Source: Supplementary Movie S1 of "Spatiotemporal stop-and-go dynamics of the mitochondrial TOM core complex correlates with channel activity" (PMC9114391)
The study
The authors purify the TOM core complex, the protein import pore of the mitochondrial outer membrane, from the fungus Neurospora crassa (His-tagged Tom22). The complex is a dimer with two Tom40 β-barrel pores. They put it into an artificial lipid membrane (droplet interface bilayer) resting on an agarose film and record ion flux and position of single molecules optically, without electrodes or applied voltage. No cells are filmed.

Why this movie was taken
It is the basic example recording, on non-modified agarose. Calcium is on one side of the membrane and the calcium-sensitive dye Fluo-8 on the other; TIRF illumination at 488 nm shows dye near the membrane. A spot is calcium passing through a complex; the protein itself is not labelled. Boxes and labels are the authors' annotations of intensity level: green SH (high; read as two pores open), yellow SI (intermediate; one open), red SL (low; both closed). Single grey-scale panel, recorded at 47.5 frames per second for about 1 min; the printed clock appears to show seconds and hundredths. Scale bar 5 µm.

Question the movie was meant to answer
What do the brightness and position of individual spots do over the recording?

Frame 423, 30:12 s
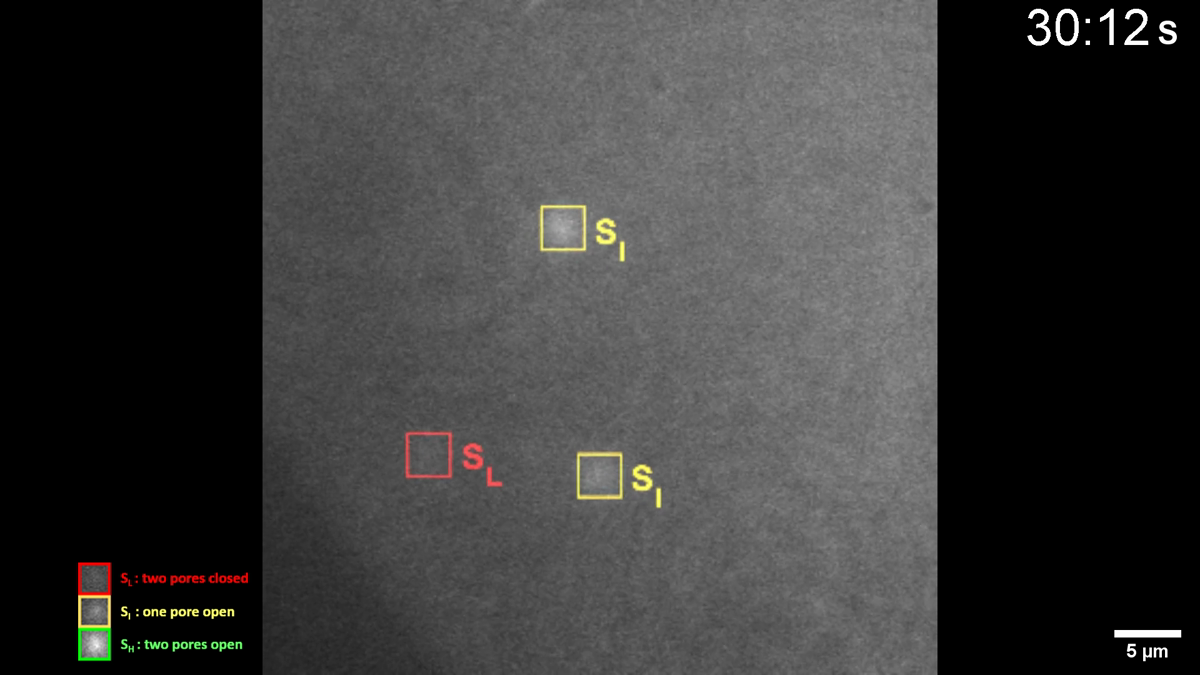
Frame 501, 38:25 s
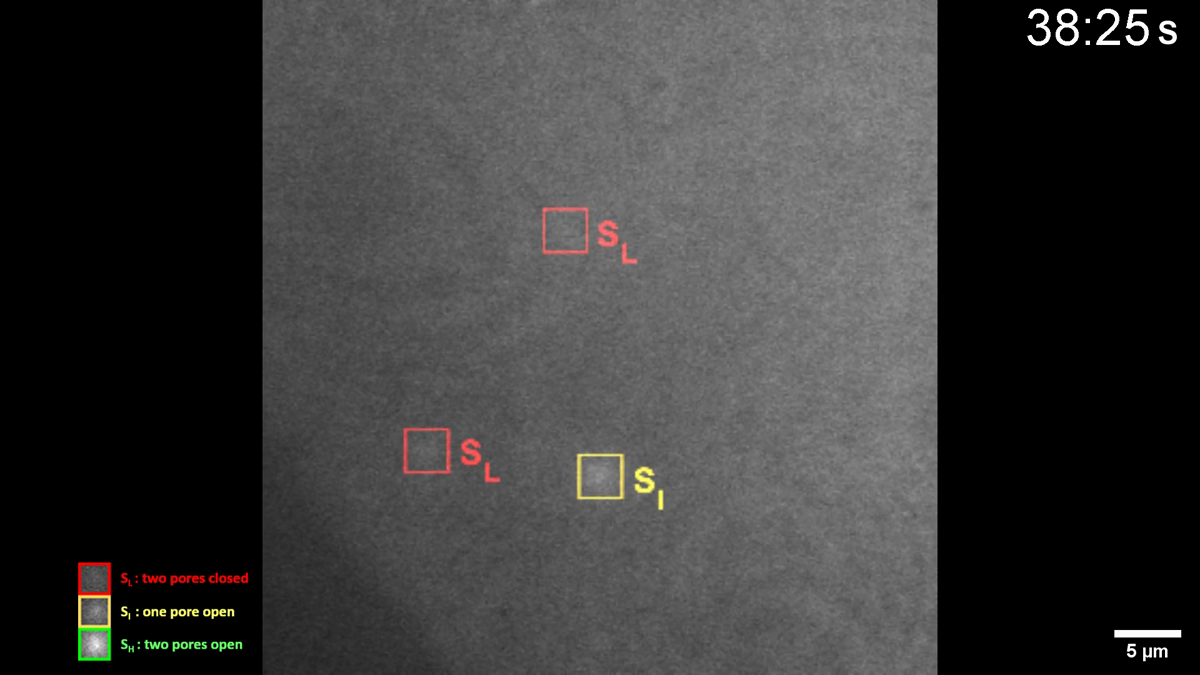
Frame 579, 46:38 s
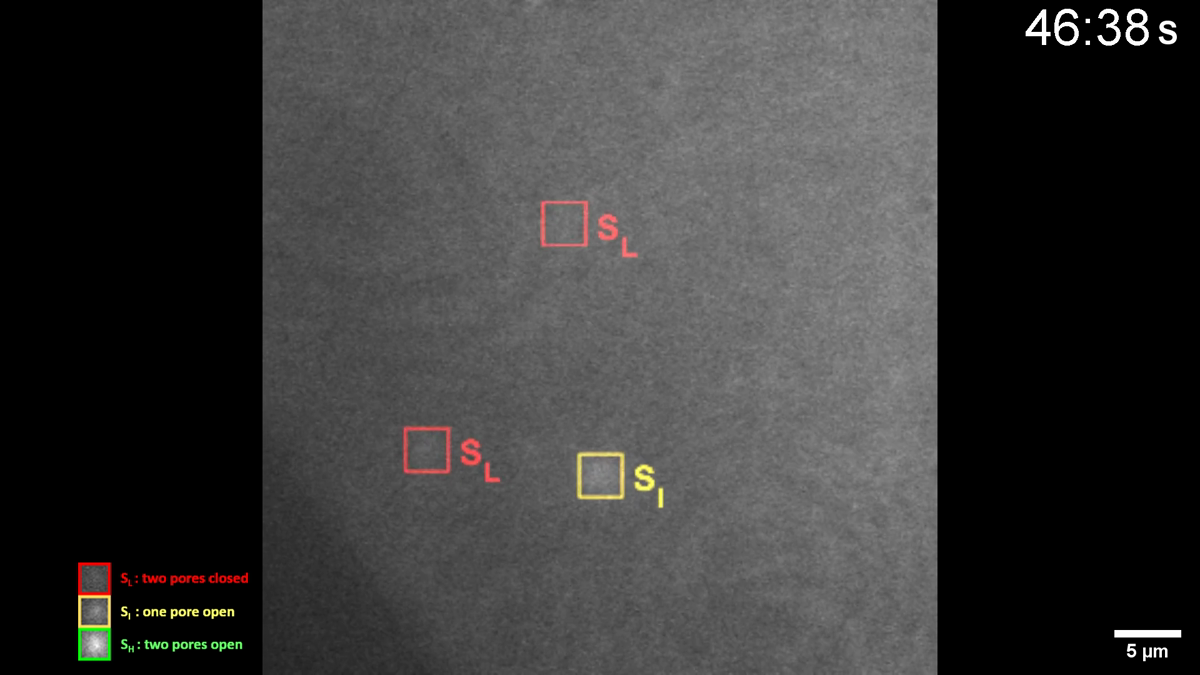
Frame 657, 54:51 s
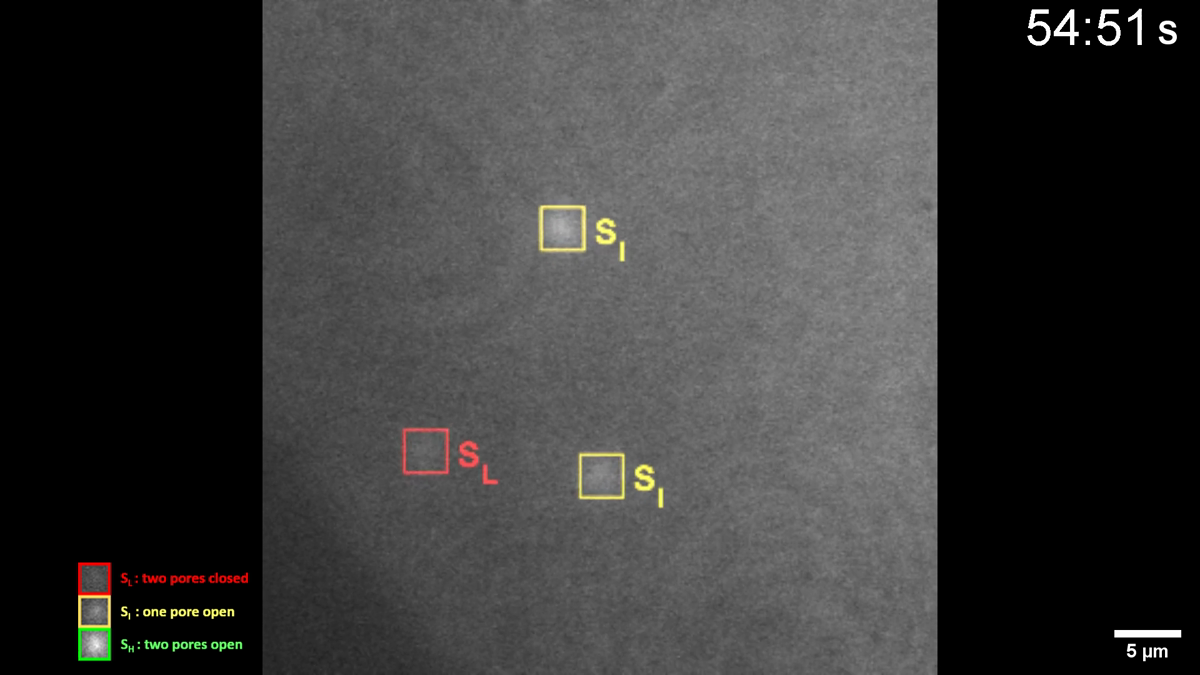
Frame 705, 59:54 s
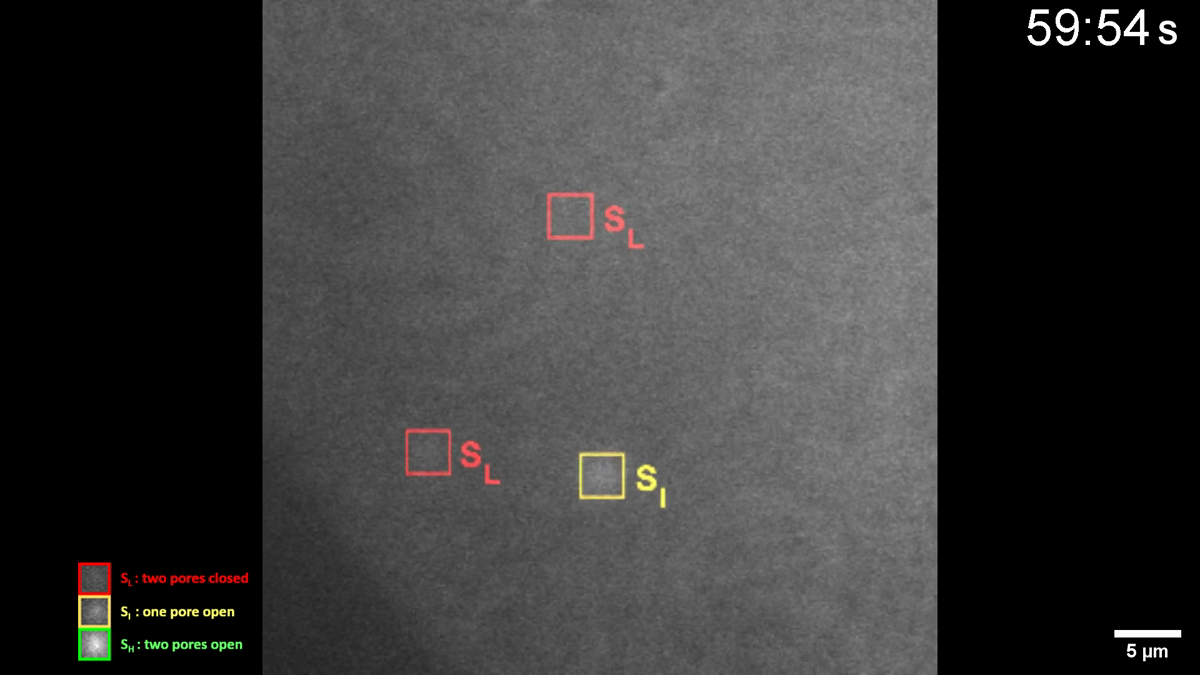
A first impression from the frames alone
Once held, the complex closes in steps and alternates between one pore and none, never returning to full flux. Frames: while fixed to within about 0.1 µm it goes from intermediate (about 9 s) to low (from 34:13), briefly intermediate (37:47-38:13), low (about 8.5 s), intermediate (from 47:03, nearly 8 s) and low again from 55:03. It had spent nearly all of its mobile time at high flux. Inference: the two Tom40 pores can gate separately, and contact may lock one shut while the other still flickers. That would make the two pores of a dimer unequal under one-sided contact. Reversible blockage still fits.

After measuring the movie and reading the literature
Held import pore flickers between half-open and closed
In this one recording a mitochondrial import pore complex that has stopped moving switches its calcium signal between half-level and nearly zero for its last 35 seconds, a trace the authors plot themselves and one too short to show that one of its two pores is locked shut.

The fungal TOM core complex has two Tom40 pores. In this movie one complex wanders while passing calcium at full rate, then stops. The first reader noted that it then only alternates between an intermediate and a low level, and suggested that contact locks one pore while the other flickers.

The test that would decide this, dwell statistics over many unselected held molecules, cannot be run from the released files. On this single trace it does not favour locking.

The observation itself is sound for this one molecule. Intensity is about 75 units while mobile, then 36-44 or 8-9 from frame 373 on, with no held sample at the high level: 17.5 s intermediate, 17.7 s low, four closings, three openings. One short closure near 51 s was missed. The intermediate spot stays within about half a pixel; in the low state position is hardly measurable. Neighbouring spots stay level, so bleaching, focus and illumination are not the cause.

If two identical pores gate independently while held, all three openings start from low with probability 0.30, and 49% of simulated 35 s periods never reach full flux. Never returning is not a rule either: in Movie S7, 7 of 8 stationary intermediate episodes were followed by full flux, 5 with clear movement, and one held spot in Movie S3 did the same. Fig. S9c,d show tethered molecules visiting full flux. For locking, two showcase Ni-NTA traces read by eye give about 0.015 and 0.06, but they were selected as immobilised. Against contact as the only cause, Fig. S10b,c show moving molecules that stay below full flux for tens of seconds.

The source paper contains the finding. Fig. 2c is this molecule's trace, step for step, and Movie S2 replays it. The text says non-moving molecules are in the intermediate or low state, that pores open and close independently, and that one bound Tom22 may leave one pore open. Later simulations with restrained Tom22 favour a narrowed pore (PMC12648644). Which pore closes, and whether Tom22 tethering or blockage by agarose does it, is untested here; stopped OmpF does not dim but protrudes less.

One small detail is unremarked in the passages read: a single upward step within the intermediate level near 30 s. The first level drifts and mobile values lie between the two, so reading it as two unequal pores is weak.

Verdict: real, ordinary for this system, already plotted and explained; locking of one pore is untested. Interest is low.

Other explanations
1. One pore locked by one-sided contact while the other flickers: about 20%. For: 0 of 3 openings in this molecule went to high; in two showcase Ni-NTA traces (Fig. 4b about 10 openings; S9a about 9; dwell times read by eye) the same conditional test gives roughly 0.015 and 0.06, but these are 2 chosen examples of a class selected as immobilised. Against: P = 0.30 in this molecule; 7 of 8 S7 episodes return to high, although mostly on release, which a lock that ends on release would also allow; Fig. S9c,d show tethered molecules visiting high.
2. Reversible blockage of pores by agarose: about 10%. It would give the same levels. Against: stopped OmpF keeps one level in 4 of 4 plotted traces (Fig. S7, n = 25 stated). OmpF barely protrudes, so this does not exclude blockage of TOM.
3. Focus, evanescent-field or bleaching change: <3%. Against: flat neighbours, discrete levels, same width (14.9-15.5 px) in intermediate.
4. A second molecule arriving or leaving: <3%. Fitted centre unchanged.

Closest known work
PMC9114391 (source; opened): same molecule, same trace, same explanation. Nothing of the observation is left as new; only the explicit dwell-time check (P = 0.30 in one molecule) is added here. PMC12648644 (J Chem Inf Model 2025; opened by keyword passages): simulations with Tom22 restrained on the IMS side favour a narrowed Tom40 pore and cite the source recordings; same proposed mechanism, simulation rather than dwell statistics. PMC13695020 (HS-AFM of yeast TOM; only the start of the abstract seen, not opened): oligomeric state rather than gating.

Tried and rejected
Bleaching, illumination and focus; saturation (affects high only); box colours as evidence in the main movie (replaced by intensity); locking from this trace (P = 0.30 and 0.49); 'never returns' as a rule (7 of 8 S7 episodes return); intermediate sublevels in S3's upper spot (overlapping neighbours, unreadable); two clean sublevels as two pores (drift and mobile values in between). Pooled dwell test not possible: S7 boxes overlap, faint yellow boxes in its Ni-NTA panel were not detected by my tracker, and figure files are not readable from Python (a check returned nothing), so Fig. 4b/S9a values are by eye.

